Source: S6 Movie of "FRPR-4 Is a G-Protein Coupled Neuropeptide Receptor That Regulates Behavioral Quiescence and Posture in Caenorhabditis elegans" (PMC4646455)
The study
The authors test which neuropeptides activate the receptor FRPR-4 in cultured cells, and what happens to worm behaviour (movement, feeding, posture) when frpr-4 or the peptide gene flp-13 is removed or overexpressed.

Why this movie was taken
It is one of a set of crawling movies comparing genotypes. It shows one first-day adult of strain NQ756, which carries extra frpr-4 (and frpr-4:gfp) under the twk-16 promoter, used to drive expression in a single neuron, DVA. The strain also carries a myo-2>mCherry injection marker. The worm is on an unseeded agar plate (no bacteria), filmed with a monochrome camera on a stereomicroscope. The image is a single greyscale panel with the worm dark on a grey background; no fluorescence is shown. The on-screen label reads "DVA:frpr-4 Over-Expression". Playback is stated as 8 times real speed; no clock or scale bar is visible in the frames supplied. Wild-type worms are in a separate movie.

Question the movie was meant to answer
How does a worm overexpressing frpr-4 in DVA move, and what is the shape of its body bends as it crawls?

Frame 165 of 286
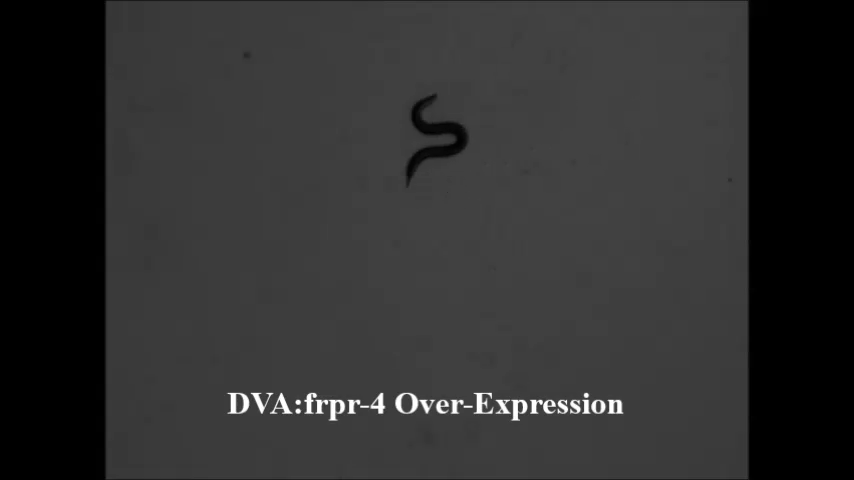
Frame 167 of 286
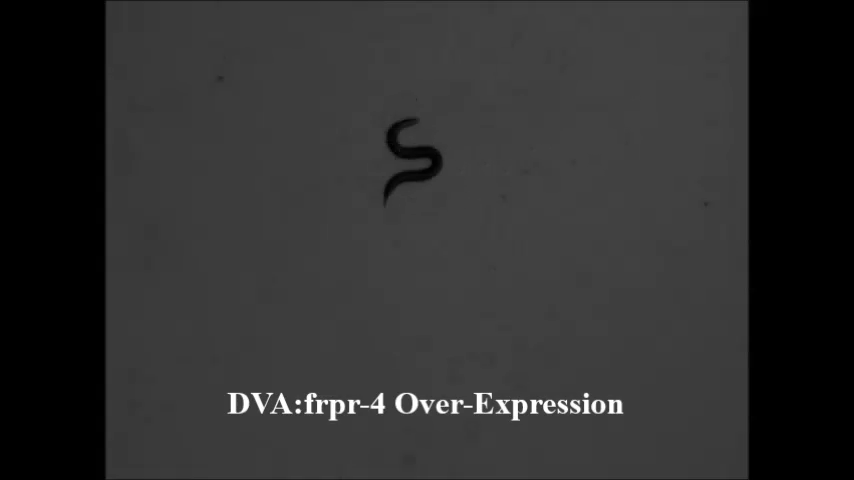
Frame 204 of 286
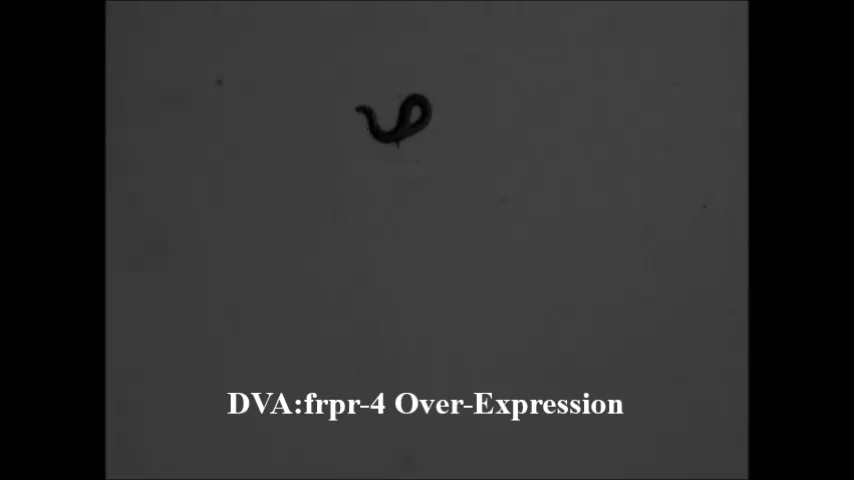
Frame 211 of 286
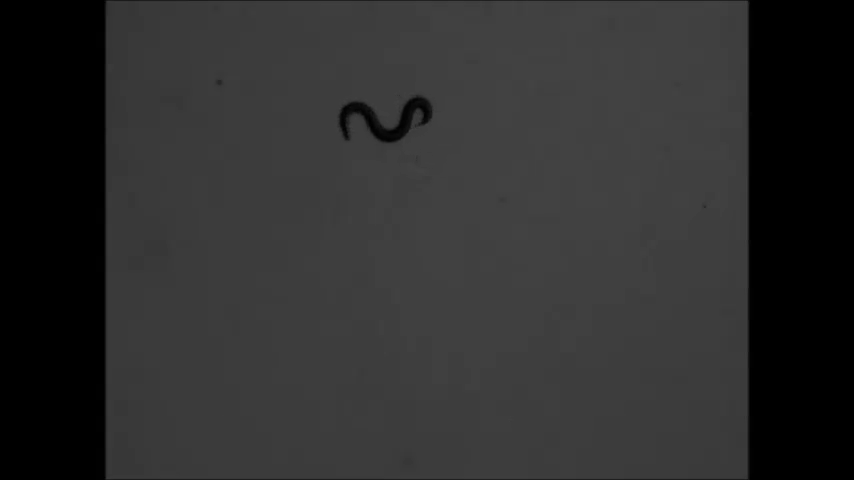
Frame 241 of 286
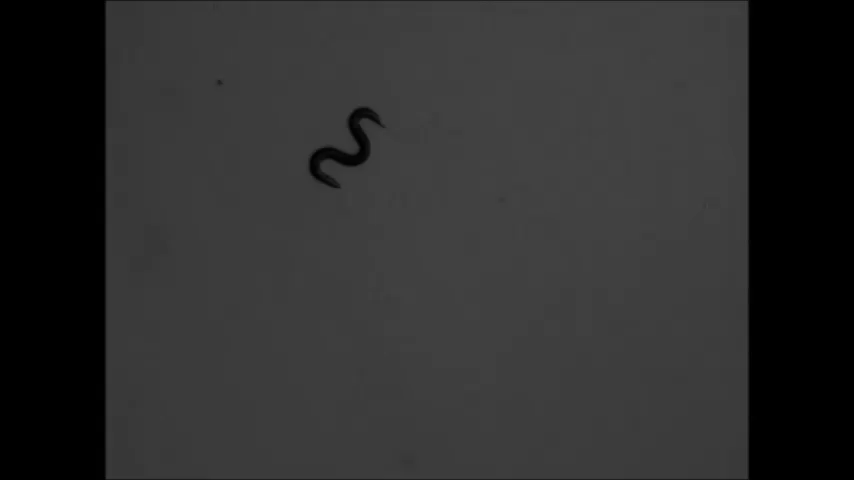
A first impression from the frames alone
Two self-crossing loops form within forward crawling and are threaded by the body, with no visible reversal. Seen: the neck bend runs past a hairpin (frames 179-187 and 241-252). The head then crosses its own body (195, 260), and the rest of the body follows through the loop (203-211, 268-276). Both times the loop acts as one unusually deep bend in the alternating series, with further deep bends after it. Known: wild-type worms make closed turns, often after a reversal, and also coil spontaneously (PMC5030097). The head crossing the body and leaving on the far side resembles over-turning coils more than a classic omega that opens on the near side. Inference: extra FRPR-4 in DVA may remove the upper limit on ordinary crawling bends, so turn-like shapes arise without a separate turn command. Spontaneous turning in a single worm remains an alternative.

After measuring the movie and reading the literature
Deep-bending worms loop over themselves, one side only
A worm carrying an extra neuropeptide receptor in one stretch-sensing neuron twice crossed its head over its own body while crawling forward with no visible backing up, and a second worm with the pathway rebuilt did so eight times; all loops were to one side in each of these two animals.

What could not be tested comes first: each genotype is one animal, dorsal and ventral cannot be told apart, and no neuron is imaged. A separate turn command is therefore not shown.

The worm in S6 overexpresses the receptor FRPR-4 under a DVA promoter. Twice its neck bend goes past a hairpin, the head crosses the body and the rest of the animal threads through, at frames 186-209 and 246-271. The looped bend turns 276 and 296 degrees, against a largest non-loop midbody bend of 215. Before both loops the body wave runs head to tail, with no negative shift. The same measure catches the wild-type reversal leading into the only loop of S3. The observation stands. Loop depth itself is not special: the wild-type loop reaches 251-361 degrees.

The behaviour repeats in S8, where FLP-13 is restored in ALA: eight measured loops without a sustained prior reversal, though one frame-pair is negative and two loops have few usable pairs. S7, where flp-13 is missing and bends are shallow, has none. In S4 and S5, with the native promoter, coils also occur, several after reversals. Playback rates differ, so rates against wild type are not a fair test.

The interpretation needs narrowing. If extra FRPR-4 merely lifted a ceiling on ordinary bends, both sides should loop. Instead 2 of 2 S6 loops are left bends and 8 of 8 S8 loops are right bends. Against a distinct turn, S6 ordinary bends are also deeper on the loop side (164 against 124 degrees), S8 loop sizes begin where ordinary bends end, and the near-equal S8 medians (145 and 142) leave out the looped right bends. I favour, at about 45%, a one-sided turning pulse added to an already deep wave, close to the known delta turn (PMC5030097) and to the undulation-plus-turning account that involves DVA (PMC4880447). A side-biased overshoot is nearly as likely.

The source paper measures bend angle and shows deep, uncrossed postures; I found no mention of loops, side or reversals. Deep bends with coiling and forward reorientation are already tied to the DVA peptide NLP-12 (PMC4148232; PMC8626090). This is a new case of a known kind; what is new is the fixed side and lack of a sustained reversal, in two animals. Filming many siblings with the vulva visible, and scoring side, prior reversal and the size of every bend, would settle it.

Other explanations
1. Overshoot of ordinary bends with no turn command (first reader's reading). The symmetric form is disfavoured: 0 of 10 loops on the other side of either animal. A form with a fixed left-right (dorsoventral) bend bias survives: S6 bends are deeper on the loop side (164 vs 124 deg), loop and non-loop sizes nearly touch in S8, and loops keep their place in the alternating series. About 38%, nearly all for the biased form. 2. Ordinary spontaneous delta/omega turns off food, unrelated to the transgene: for, wild type makes one-sided crossing turns (PMC5030097), and the S3 loop is equally deep; against, eight loops in S8 and none in S7, and the S3 loop follows a reversal. Playback is 8x in S6-S8 and 16x in S3, so rates per frame are not comparable with wild type. About 12%. 3. Hidden brief reversals between frames, or plate moves as trigger: wave direction is forward before both S6 loops; loop 2 follows no move; sub-frame reversals cannot be excluded. About 5%.

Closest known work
PMC5030097 (opened by passages), nearest: wild-type delta turns, in which the head fully crosses the body by ventral over-turning. Same: shape and one-sidedness. Differs: wild type, no DVA or FRPR-4. PMC4148232 (opened by passages): overexpression of the DVA peptide nlp-12 gives deep bends, more high-angle turning and 'occasional bouts of coiling'; nlp-12 loss cuts reorientations not tied to omega turns. Differs: other molecule; no loop side or threading in the passages read. PMC8626090 (opened by passages): NLP-12 via CKR-1 on head motor neurons promotes forward reorientations. PMC4880447 (opened by passages): posture as undulation plus turning modes controlled by AVK and DVA. PMC4646455: source paper. Left as new: the fixed side and absence of a sustained prior reversal of loops in two DVA>frpr-4 animals.

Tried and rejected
Reversal before the S6 loops: rejected by curvature-wave direction, with the wild-type reversal as positive control. Plate motion as sole trigger: only loop 1 follows a move. Symmetric removal of a bend limit: disfavoured by 10 of 10 one-sided loops. Automatic bend linking across loops gave flipped signs within loops, so sides came from non-loop frames before and after. First skeleton resolver failed on all loops; rewritten and checked by eye. The S8 hole at frame 41 was left out (image-edge gap). S8 frames 82-90 were reversed head to tail by the orientation rule and corrected after viewing crops. Loop turning could not be measured for two of eight S8 loops.

